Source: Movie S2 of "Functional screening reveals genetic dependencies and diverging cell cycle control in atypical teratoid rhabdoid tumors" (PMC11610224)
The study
The authors use CRISPR screens and drug tests in human atypical teratoid rhabdoid tumour (ATRT, a childhood brain tumour) cell lines to look for genes and drugs that affect growth and the cell cycle. One gene they follow up is AMBRA1, which encodes a substrate receptor of a ubiquitin ligase.

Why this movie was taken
It is part of a live-imaging test of time spent in mitosis. It shows cultured BT12 cells (human ATRT line) in which AMBRA1 was targeted for knockout by CRISPR (sgAMBRA1), treated with 200 nM LY3295668, an inhibitor of the mitotic kinase Aurora A (AURKA). Companion movies show the same cells in DMSO and a second ATRT line, CHLA06, with each treatment. Phase contrast, 20x objective, single panel, no fluorescent marker. One image every 20 min for 60 h (181 frames); no clock is printed. Scale bar 38 µm.

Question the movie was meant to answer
How do BT12 cells with AMBRA1 knocked out behave in mitosis when AURKA is inhibited, and how long does mitosis last?

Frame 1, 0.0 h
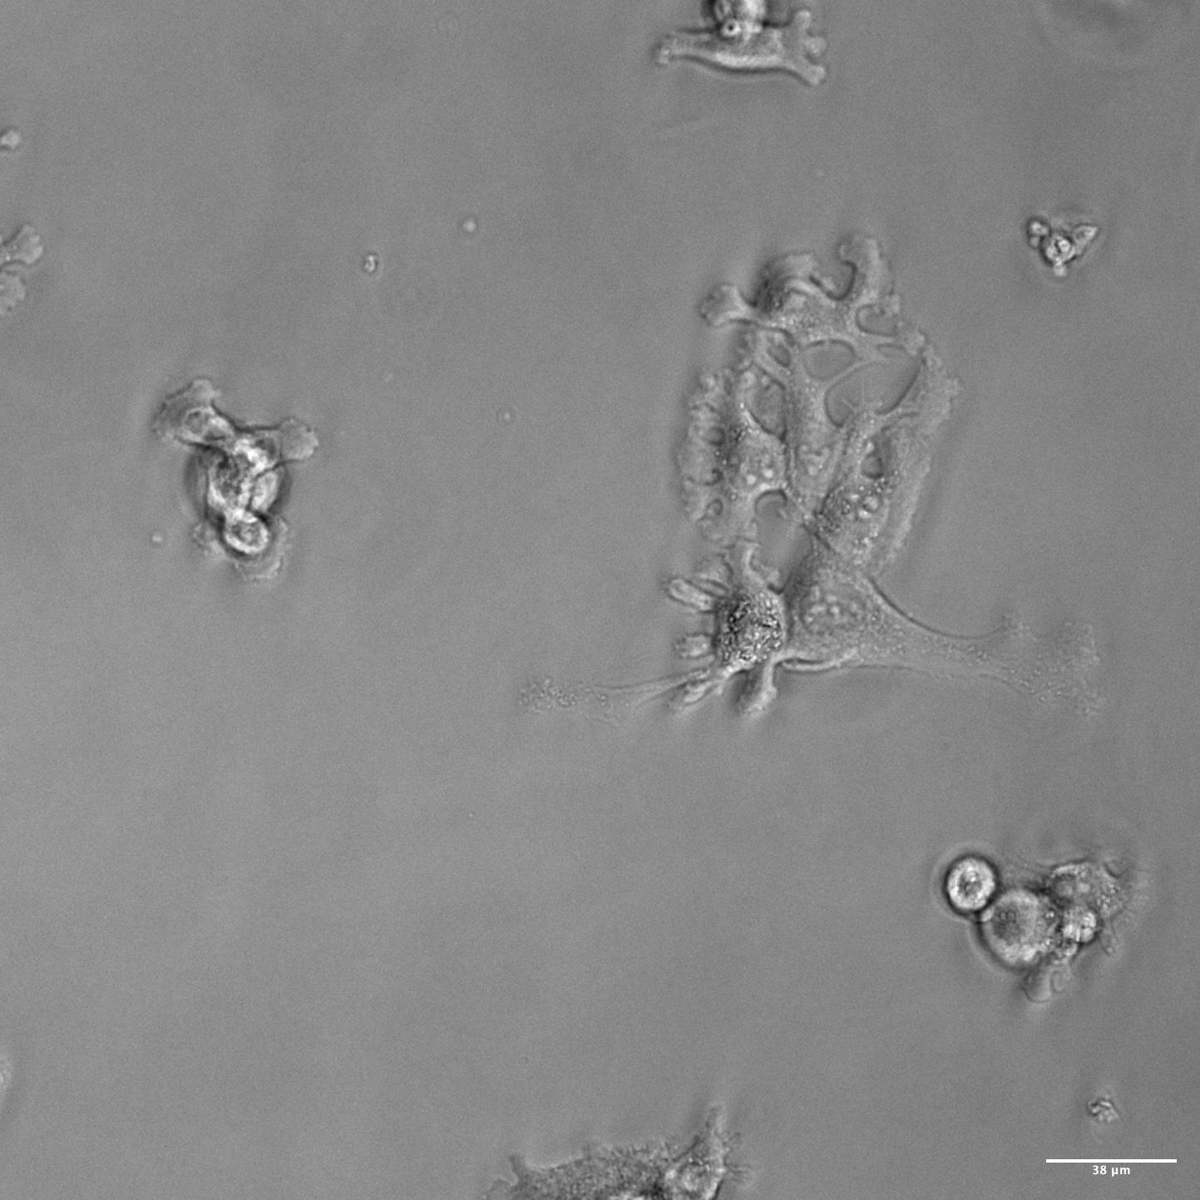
These are human ATRT cells (BT12), an adherent line that divides by rounding up, building a spindle, splitting and respreading. Aurora A normally matures the centrosomes and, with TPX2, helps build a bipolar spindle. When it is inhibited, spindles form slowly or abnormally, and the assembly checkpoint typically holds cells in mitosis until they divide, slip out undivided or die. AMBRA1 directs the CRL4 ubiquitin ligase to D-type cyclins, so its loss is known to stabilise cyclin D and push cells through G1. The experiment asks how cells with that drive cope with a compromised spindle. Without a chromosome marker, rounding is the proxy for mitosis.

Most cells in the central colony are in interphase: they lie flat and adherent, nucleoli show in several nuclei, and thin lamellae spread outward, including one very long extension from the large lower cell. Its granular neighbour is contracted with blunt protrusions, which could mean stress or retraction rather than division. In the cluster at lower right, two cells are round, one about 22 µm across and the other about 15 µm. The larger is a plausible mitotic cell, but one frame cannot separate mitosis from poor attachment or early death, nor show when rounding began.

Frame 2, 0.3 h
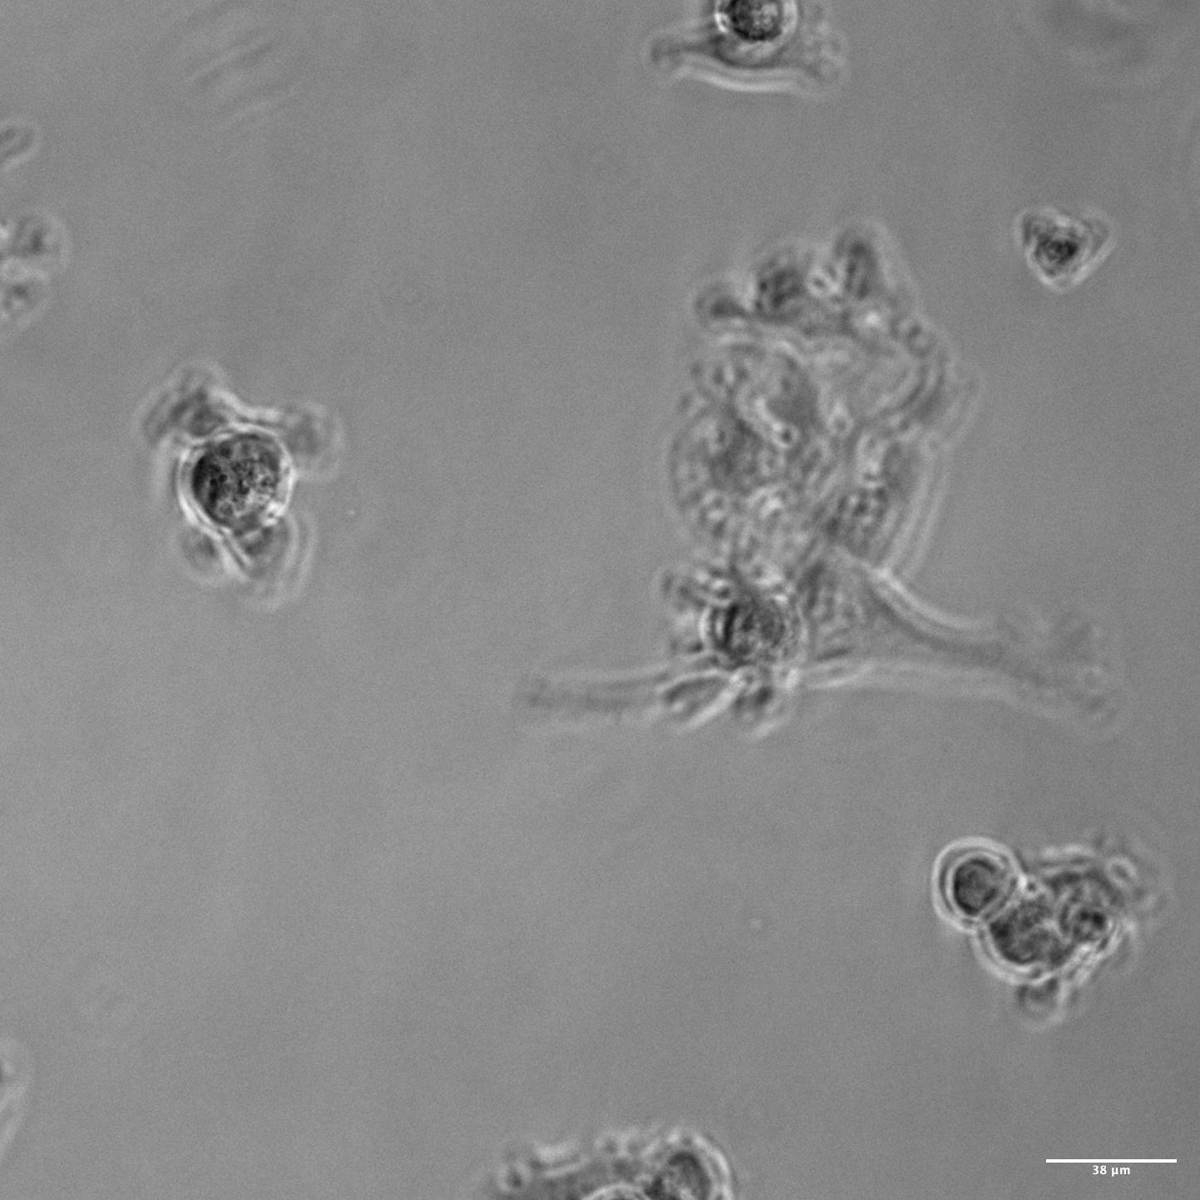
Over these 20 minutes the cells show no clear step into or out of mitosis. The large lower cell of the central colony keeps its long extension, and its contracted neighbour still has its blunt protrusions and trailing process, so both remain anchored and neither has fully rounded. The focal plane has shifted, so the darker cell bodies, doubled edges and lost nucleoli cannot be read as condensation, death or nuclear envelope breakdown.

The new plane does bring out tall, rounded bodies in the small left-hand cluster and beside the flat cell at the top edge. Both positions already held raised material at the start, so these are probably cells or clumps that were already rounded, not new mitotic entries. In the lower-right cluster, the two round cells remain side by side, with no convincing furrow or respreading. That fits a mitotic hold in the larger one, but 20 minutes is short even for a normal mitosis, so it says nothing yet about Aurora A inhibition.

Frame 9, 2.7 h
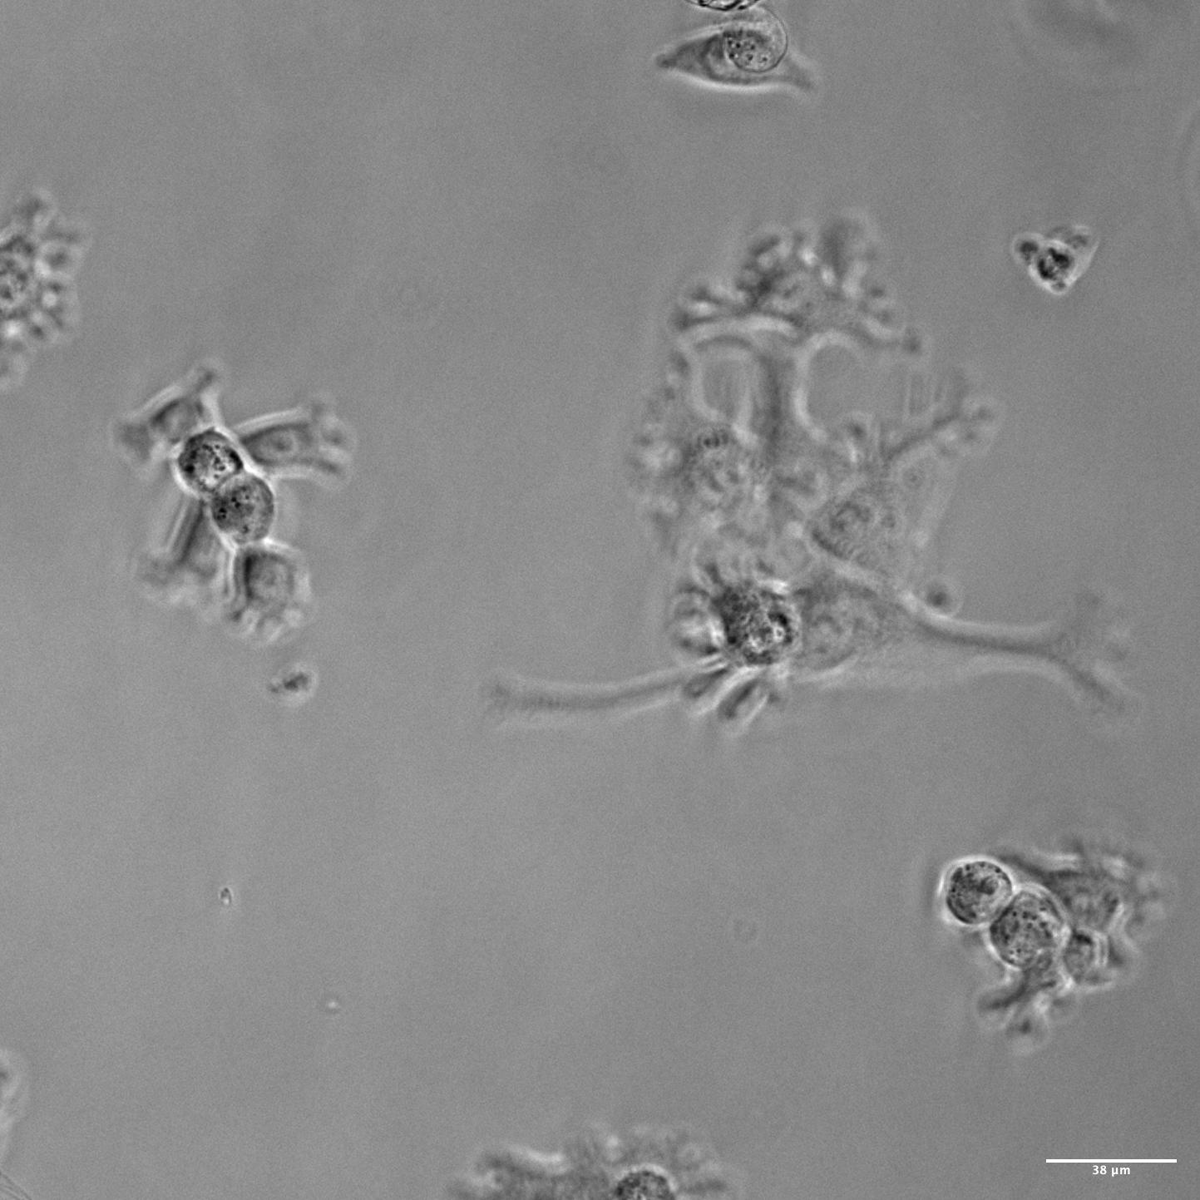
The round cells are staying round, which fits a prolonged mitosis but does not prove it. In the lower-right cluster both cells remain spherical, with no furrow or respreading, over more than two hours. They are now about 20 and 22 µm across, so I underestimated the smaller one, and it is also a mitotic candidate. Neither shows a clear metaphase plate, only scattered granules, so weak adhesion remains possible.

The large rounded body in the left cluster resolves early on into two touching round cells, each about 19 µm. Together they look too small to be halves of one 30 µm sphere, so overlapping cells coming apart is likelier than division. Both then stay round while their neighbours spread.

The interphase cells remain motile. Gaps widen in the upper central colony as cells pull apart, and the large lower cell narrows its broad extension into a stalk with a spreading tip, probably by actomyosin contraction behind an adherent front. Its granular neighbour keeps its anchored protrusions, which argues against mitotic rounding.

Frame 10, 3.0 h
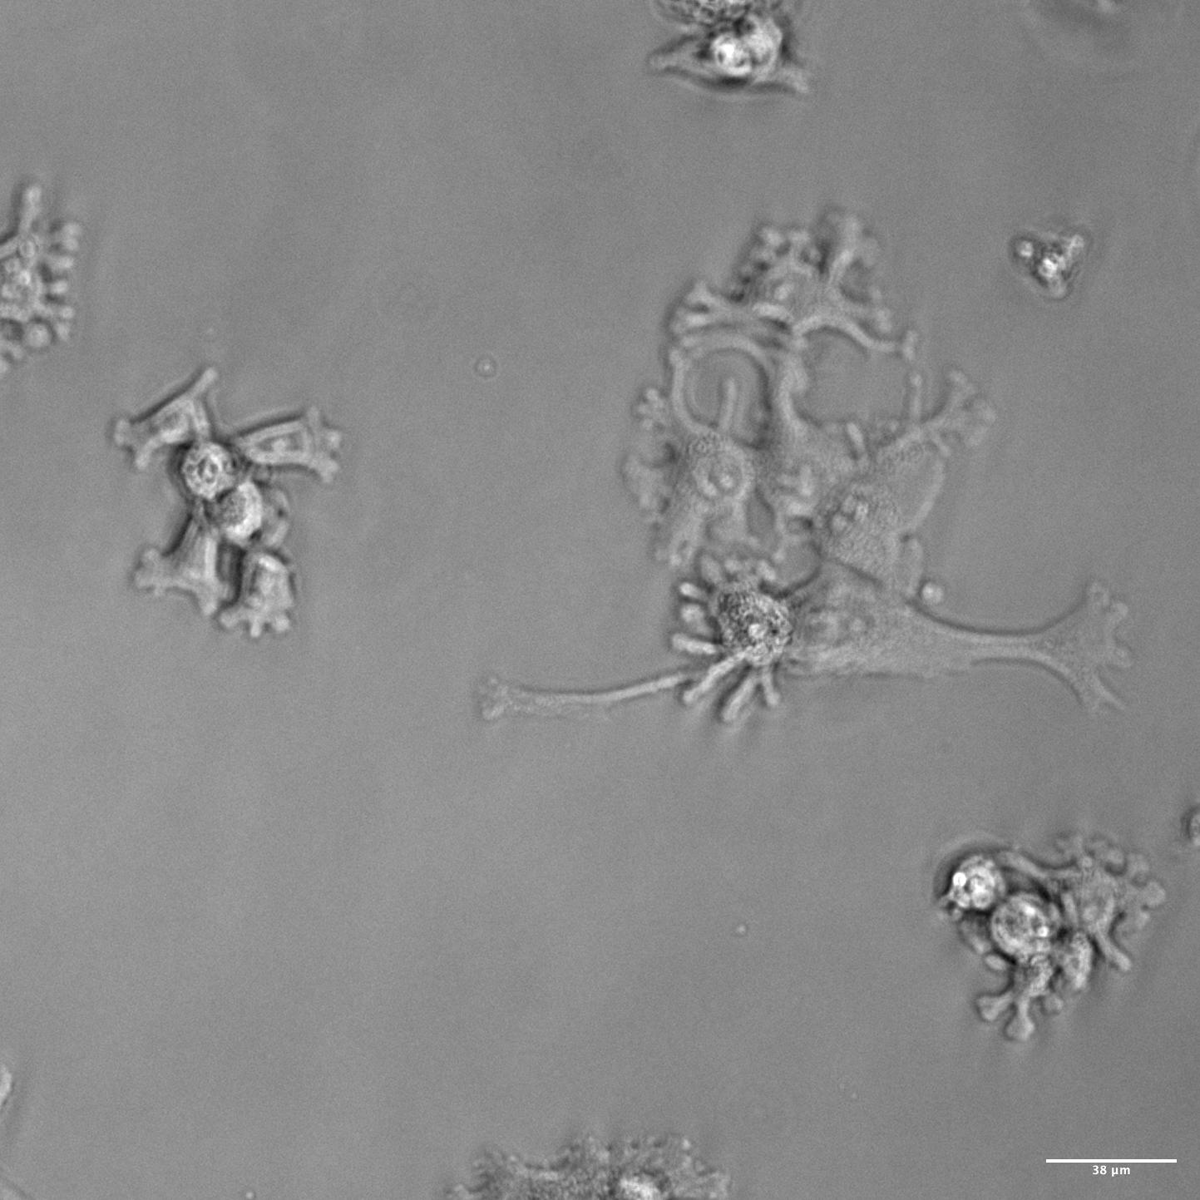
No cell visibly enters or leaves mitosis in this interval. Focus has dropped toward the substrate, so the bright spots and smaller outlines of the round cells do not show condensation, shrinkage or death. The two candidates in the lower-right cluster and the touching pair in the left cluster are still round and undivided, extending their apparent hold to about three hours. The smaller lower-right candidate now shows tiny knobs at its outer edge. These could be blebs or first attachment feet, or basal structures that were out of focus before.

This plane shows how the interphase cells grip the dish, through blunt, club-ended protrusions, probably actin-rich adhesive lobes. The granular cell in the central colony sits on a ring of such fingers plus its long process, which strengthens the case for a contracted, anchored cell. Nucleoli are again visible in several of its flat neighbours, so those nuclei are still intact and in interphase.

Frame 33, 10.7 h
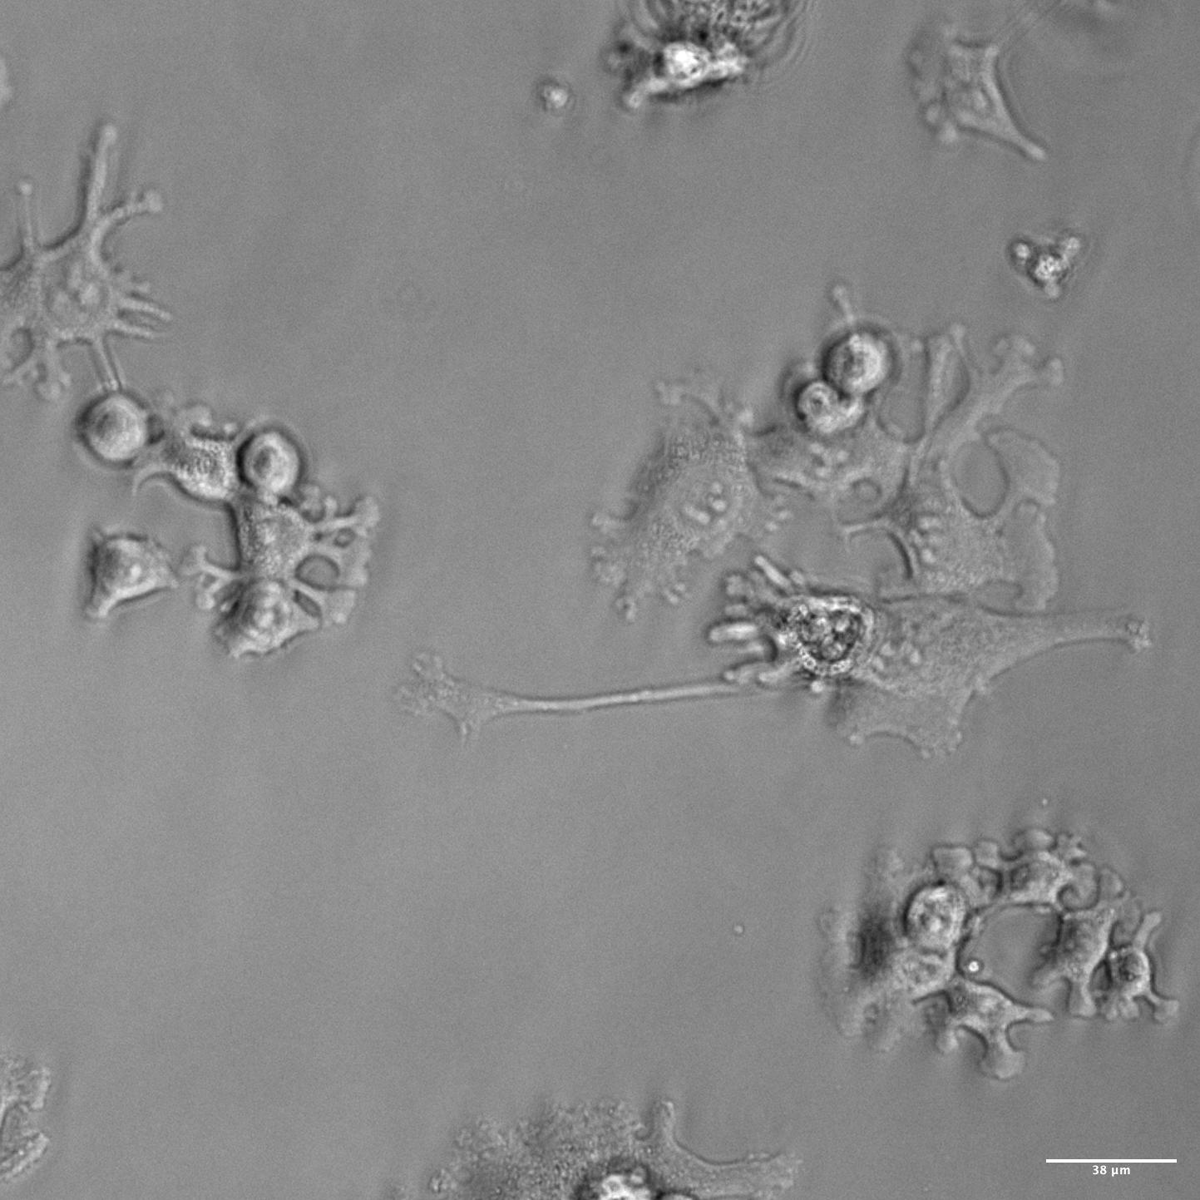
Two cells round up and divide in two despite Aurora A inhibition, so the spindle can still become functional enough for cytokinesis. In the lower-right cluster, a flat, fingered cell is a sphere by 4.3 h and two smaller round cells by 5.3 h, which later respread. The top cell of the central colony gathers at 8.7 h, is a sphere of about 25 µm at 9.0 h and is two touching round cells of about 17–18 µm by 10.3 h. Rounding to two cells therefore takes only about 1.0–1.3 h, leaving little room for a long checkpoint hold. Chromosome segregation cannot be judged.

Two cells of the left cluster round at 10.3–10.7 h, probably entering mitosis.

Prolonged mitosis now looks doubtful for the earlier candidates. The left pair spreads without visible division, and the larger lower-right cell flattens from about 5.7 h, also without clear division. They may have been non-mitotic or, less certainly, slipped. Its partner stays round beyond 10 h, so arrest and poor adhesion both remain possible.

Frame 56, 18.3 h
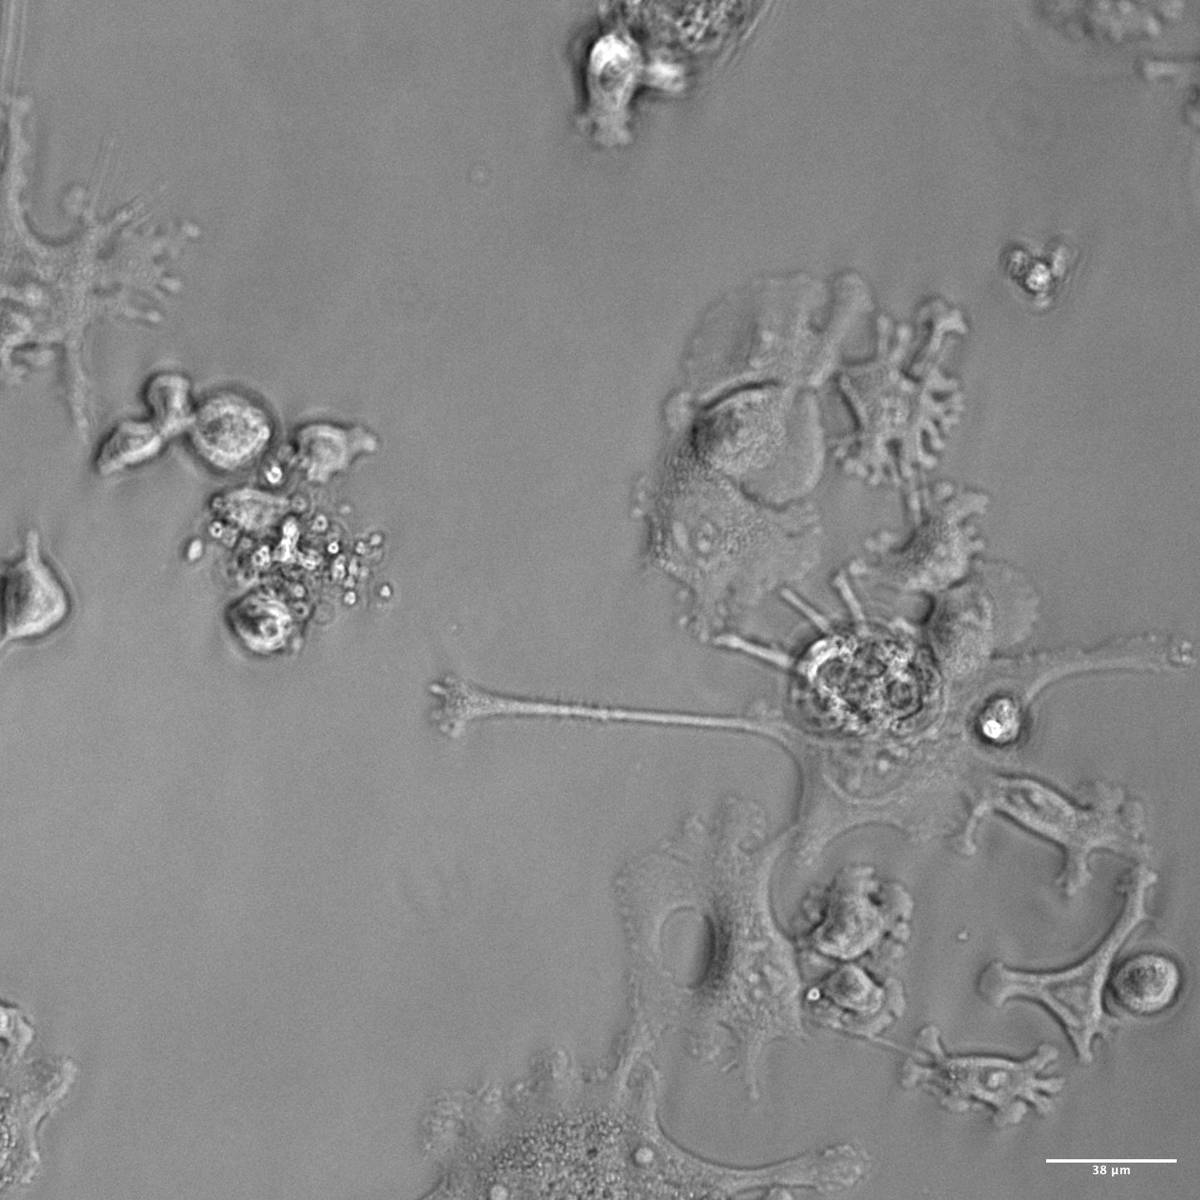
Most mitoses still end quickly in division, but two cells now fail to divide. Both newly rounded left-cluster cells become pairs by 11.3 and 11.7 h, about 1 h after rounding, and then respread. In the central colony, a cell gathers at 12.3 h, is round on retraction fibres from 12.7 h and is two by 14.3 h. A lower-right cell lets go by 14.0 h and is two by 15.7 h; it is probably the long-rounded candidate, which flattened first, so its earlier rounding was probably not mitotic arrest.

Between 13.7 and 14.3 h, a flat central cell with clear nucleoli draws up into a dome about 30 µm across. A brief notch at 15.7 h does not become a furrow, and from about 17 h it spreads a lamella, still one cell. Mitotic slippage after roughly 2.5 h, or a non-mitotic contraction, would explain this. In the left cluster, a branched cell pulls in its arms by 14.7 h, stays a smooth round body for two hours and fragments into blebs within 20 minutes at 17.0 h, which resembles apoptosis, possibly from mitosis. A neighbour is newly round at 18.3 h.

The granular cell swells to roughly 40 µm with large vacuoles while keeping its anchors, suggesting stress or engulfed material.

